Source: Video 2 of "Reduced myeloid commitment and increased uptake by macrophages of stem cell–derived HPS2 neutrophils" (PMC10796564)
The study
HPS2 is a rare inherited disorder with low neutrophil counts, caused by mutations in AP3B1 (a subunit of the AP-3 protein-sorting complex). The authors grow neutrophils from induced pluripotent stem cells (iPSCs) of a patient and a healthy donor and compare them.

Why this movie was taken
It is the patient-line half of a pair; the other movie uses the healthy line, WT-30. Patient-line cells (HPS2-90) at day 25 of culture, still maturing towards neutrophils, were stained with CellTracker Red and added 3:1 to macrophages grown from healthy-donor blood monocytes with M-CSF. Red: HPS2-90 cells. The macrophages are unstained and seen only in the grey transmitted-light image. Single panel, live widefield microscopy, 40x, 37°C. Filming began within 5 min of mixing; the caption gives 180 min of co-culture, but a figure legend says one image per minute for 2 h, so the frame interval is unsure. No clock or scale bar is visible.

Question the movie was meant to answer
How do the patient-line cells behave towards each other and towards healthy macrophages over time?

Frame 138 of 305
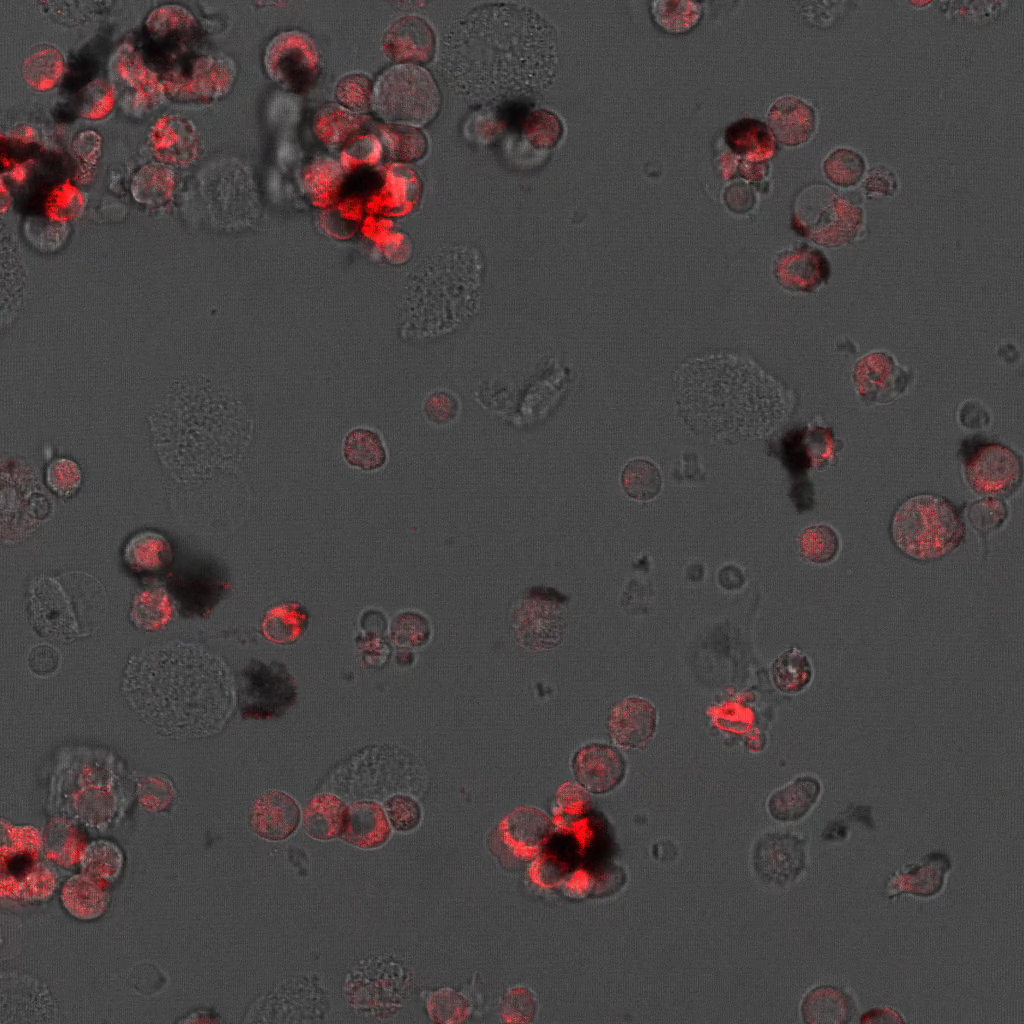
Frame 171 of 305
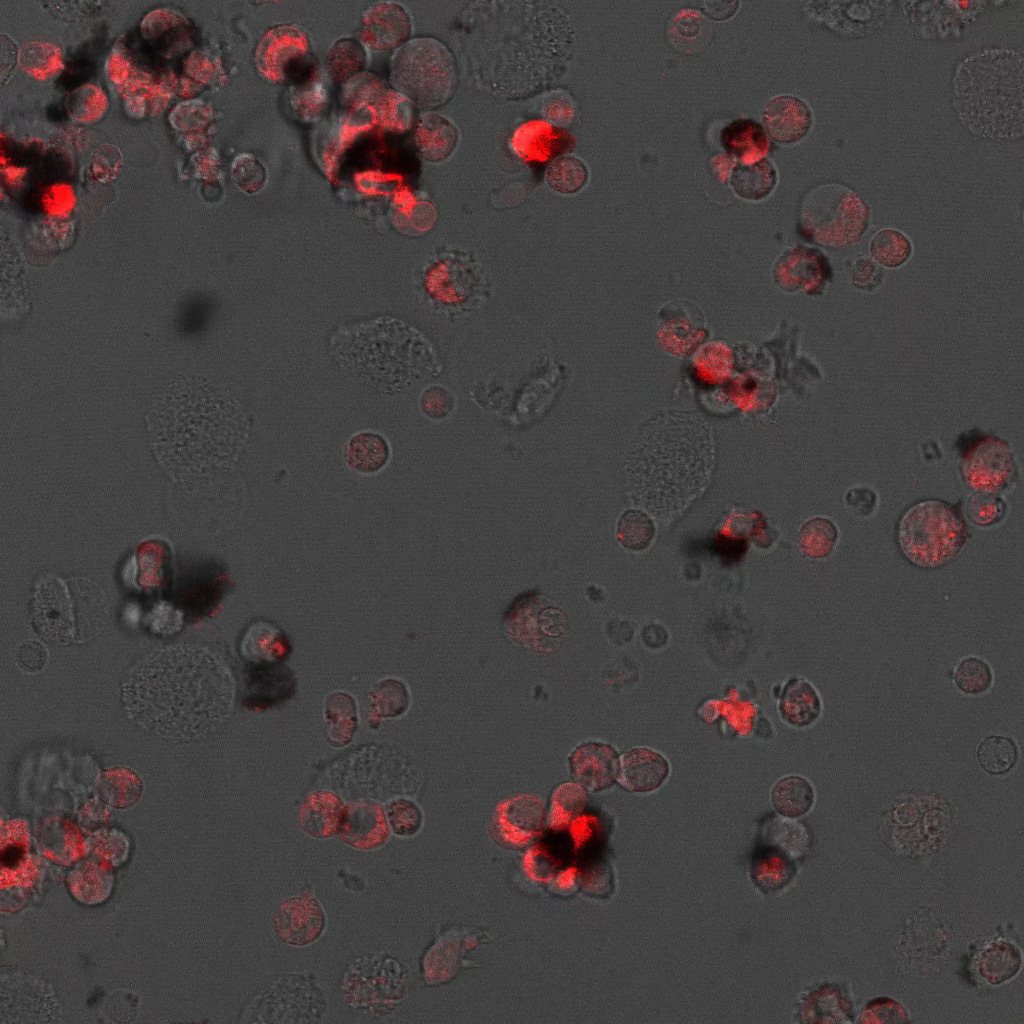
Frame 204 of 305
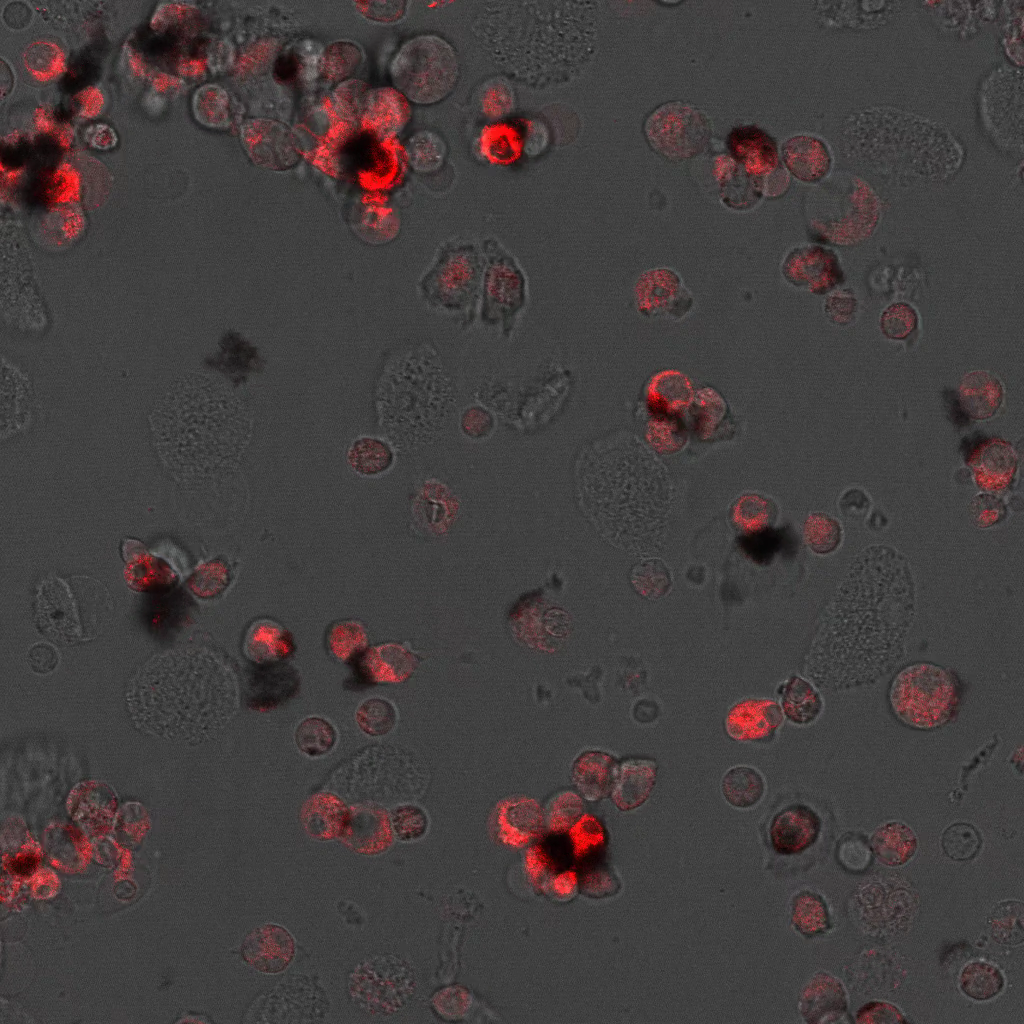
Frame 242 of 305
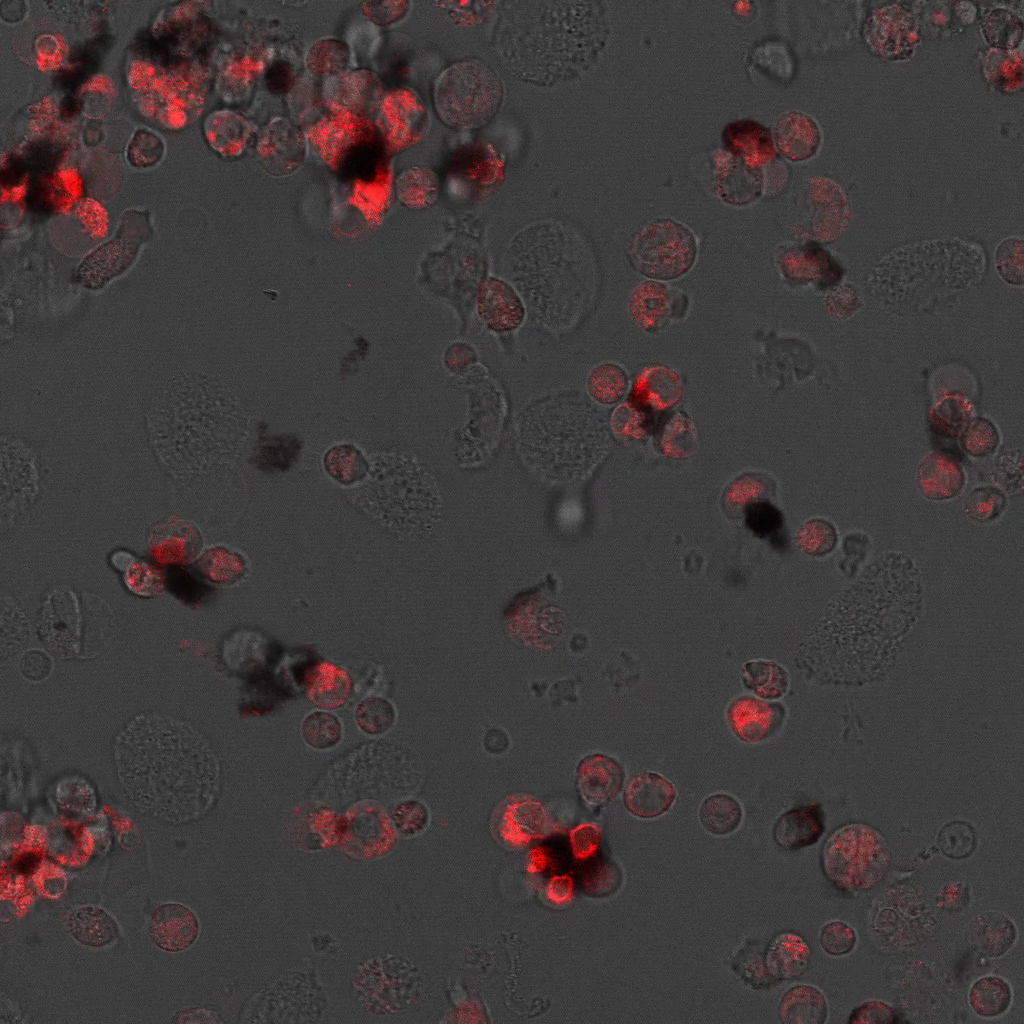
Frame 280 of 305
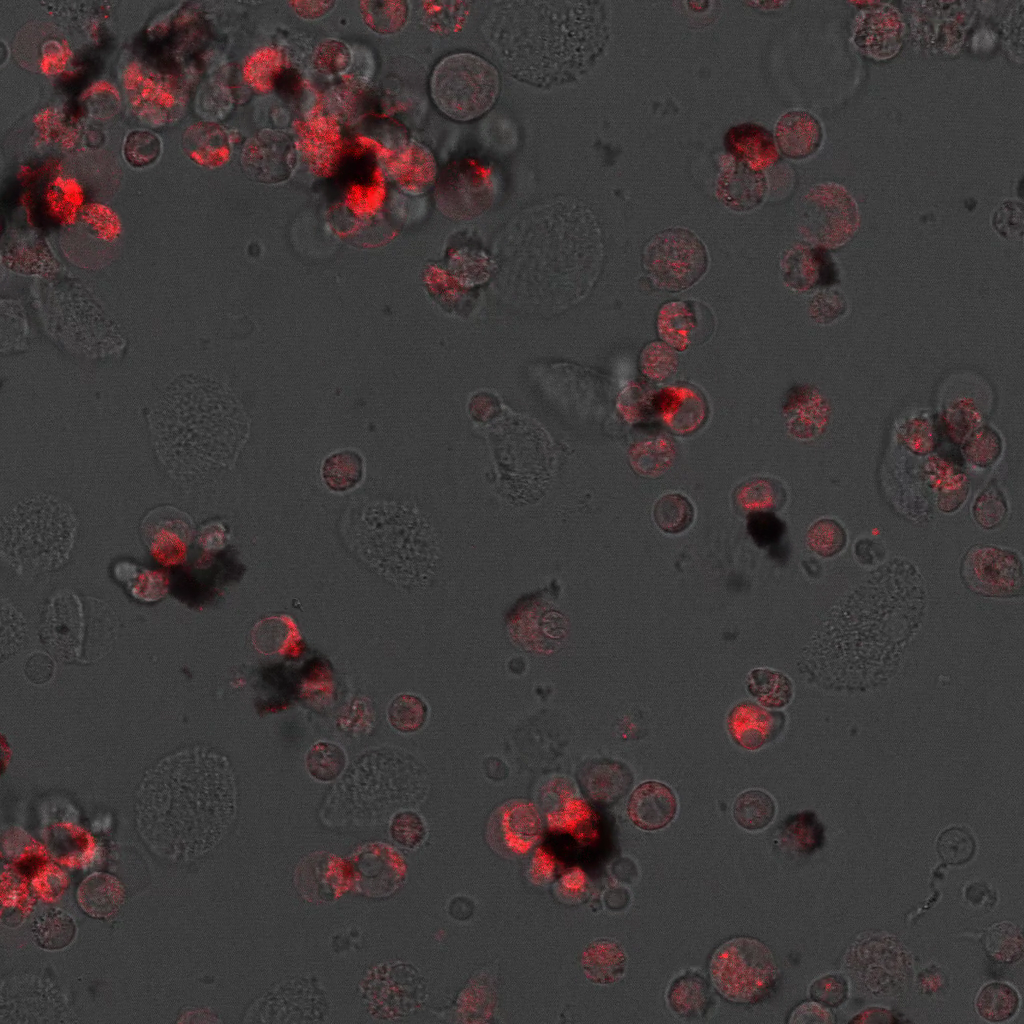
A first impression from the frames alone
Possible hidden engulfment: a macrophage is lost among blebbing patient cells, then an oval body with several labelled lumps stays at that spot. Seen: two smooth patient cells beside the small macrophage turn rough and fragmented between about frames 131 and 148. The macrophage blurs by about 148-157 and is gone by 171. From about 183-192 an oval outline, larger than most nearby patient cells and holding several labelled profiles, sits at the clump edge and persists to the end. Inference: the macrophage may have climbed over the cells and taken up labelled material, which would be this movie's best uptake candidate. The notes treated the loss and the later lumpy body separately. Recovery of the two cells and pressing together under one apparent outline fits as well, as does a macrophage that simply lifted off.

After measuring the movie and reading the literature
Lumpy cell likely re-formed patient cell, not engulfment
The suspected macrophage meal is better explained as one labelled patient cell that bubbled apart, briefly formed two lobes and became one cell of about its original size again, while the neighbouring macrophage went out of focus and was lost from view.

What cannot be tested comes first: there is no nuclear, death or macrophage label and no z-stack, so uptake cannot be formally excluded. The first reader saw a macrophage lost beside two blebbing patient cells and later a lumpy labelled body in the same area. Those events are real (one event), but the frames favour another link between them.

At first two smooth patient cells lie beside a spread macrophage: upper cell A, about 11.4 um across, and lower cell B, about 13 um (scale borrowed from Video 1). B blebs from frame 133 and by 147 is a core ringed by blebs. A round labelled body then appears at the foot of the A/B column, separates at 170-171 and enlarges, while the rest of B rounds up by 178-182. These lobes, 9.7 and 9.5 um, touch at 180-183, share one outline by 189-192, and form one round lumpy cell by 217-226. It is 13.3-13.8 um across, like B at the start, and A is still beside it. Two cells before, two after. That the second lobe came from B is inferred from contact.

Some measurements speak against this. If all were spheres the final cell would be about 40% larger than its two lobes, so flattening, lost-and-regained blebs or added material is needed. Red signal in the A/B window falls by over half from 130 to 180, and the final cell carries less red than B did; bleaching and focus may explain this but were not corrected.

The macrophage's fine texture roughly halves by 152 while another macrophage's does not. Its blurred shadow drifts to the clump edge and overlaps the later lumpy cell. Its end is unseen. No macrophage edge is seen closing round cargo.

A second, isolated cell in this movie also becomes lobed and then round again, making 2 of 2 cells followed, both chosen by eye. In the healthy-line movie one cell followed blebs strongly but leaves before any recovery. So blebbing alone does not mark the patient genotype.

Cause is untested: reversible blebbing, stress, failed division and fusion of two labelled cells all remain. The paper does not describe the event; Fig 3C boxes other sites, and the authors conceded to a reviewer that widefield images cannot tell overlap from uptake. Recovery after profound blebbing is known in neuronal lines. What remains is a caution for reading this movie: a multi-profile labelled cell need not be a fed macrophage.

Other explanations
(a) M engulfed the material and LR is M with cargo: about 7%. For: M's blurred patch overlaps the later position of LR and its end is unseen; LR exceeds the lobes by about 40% if both are spheres. Against: LR forms by two labelled bodies merging, with no unlabelled edge seen closing round them; LR is about 56 px across against roughly 75-95 px (by eye) for spread M, though a rounded macrophage would be smaller.
(b) Two patient cells fuse, or one takes up the other (including a labelled iPSC-derived macrophage): about 15%. For: one outline takes in two round bodies at 183-192, internal profiles persist, apparent size gain. Against: A and B before, A and LR after, with no third cell needed; the right lobe is first seen joined to the column.
(c) Failed division with furrow regression, as a form of the best explanation: about 15 of its 70 points. For: near-equal lobes, narrow join, regression. Against: about 40 frames of blebbing before any two-lobe shape; right lobe enlarges late from a small body; no nuclear label.
(d) Two intact cells pressed under one outline: about 8%. For: profiles remain inside. Against: the dividing line is lost and the body is round by 217-226.
(e) Light or handling stress as trigger: untested. Shadow at 127, but another cell was ruffling at 124-126, and a WT cell blebs.

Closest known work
PMC10329692 (opened) is nearest: neuronal lines recover from profound blebbing after ethanol is washed out; z-VAD did not block the blebbing. Same: blebbed cells regain normal shape. Differs: neuronal lines, and an applied then removed stressor; here neutrophil-lineage cells, no deliberate stressor, large lobes merging. PMC10796564 (source, opened): same cells; uptake and viability, not this. Not opened, abstracts only: PMC6170572 and PMC5655817 (anastasis reviews); PMC6414319 (dynamic versus apoptotic blebbing in human embryonic stem cells) and PMC4632591 (bleb retraction); PMC8065111 and PMC6933522 (cytokinesis). Left as new: only the setting, in 2 cells of one movie.

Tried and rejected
Automatic circle fits gave radii of 15-28 px for the same cells, and texture segmentation failed; both discarded for checked hand outlines. The bleaching reference box missed its cell, so red totals are not bleach-corrected. Red transfer from A to LR could not be tested because A's signal swings from 6k to 65k, probably with focus. The shadow at 127 as sole trigger was dropped, since another cell ruffled by 124-126. A granular patch above LR at 198-214 may be M returning or clump cells; not identified. Blebbing rates in HPS2 and WT were not counted. V3 frames not viewed.

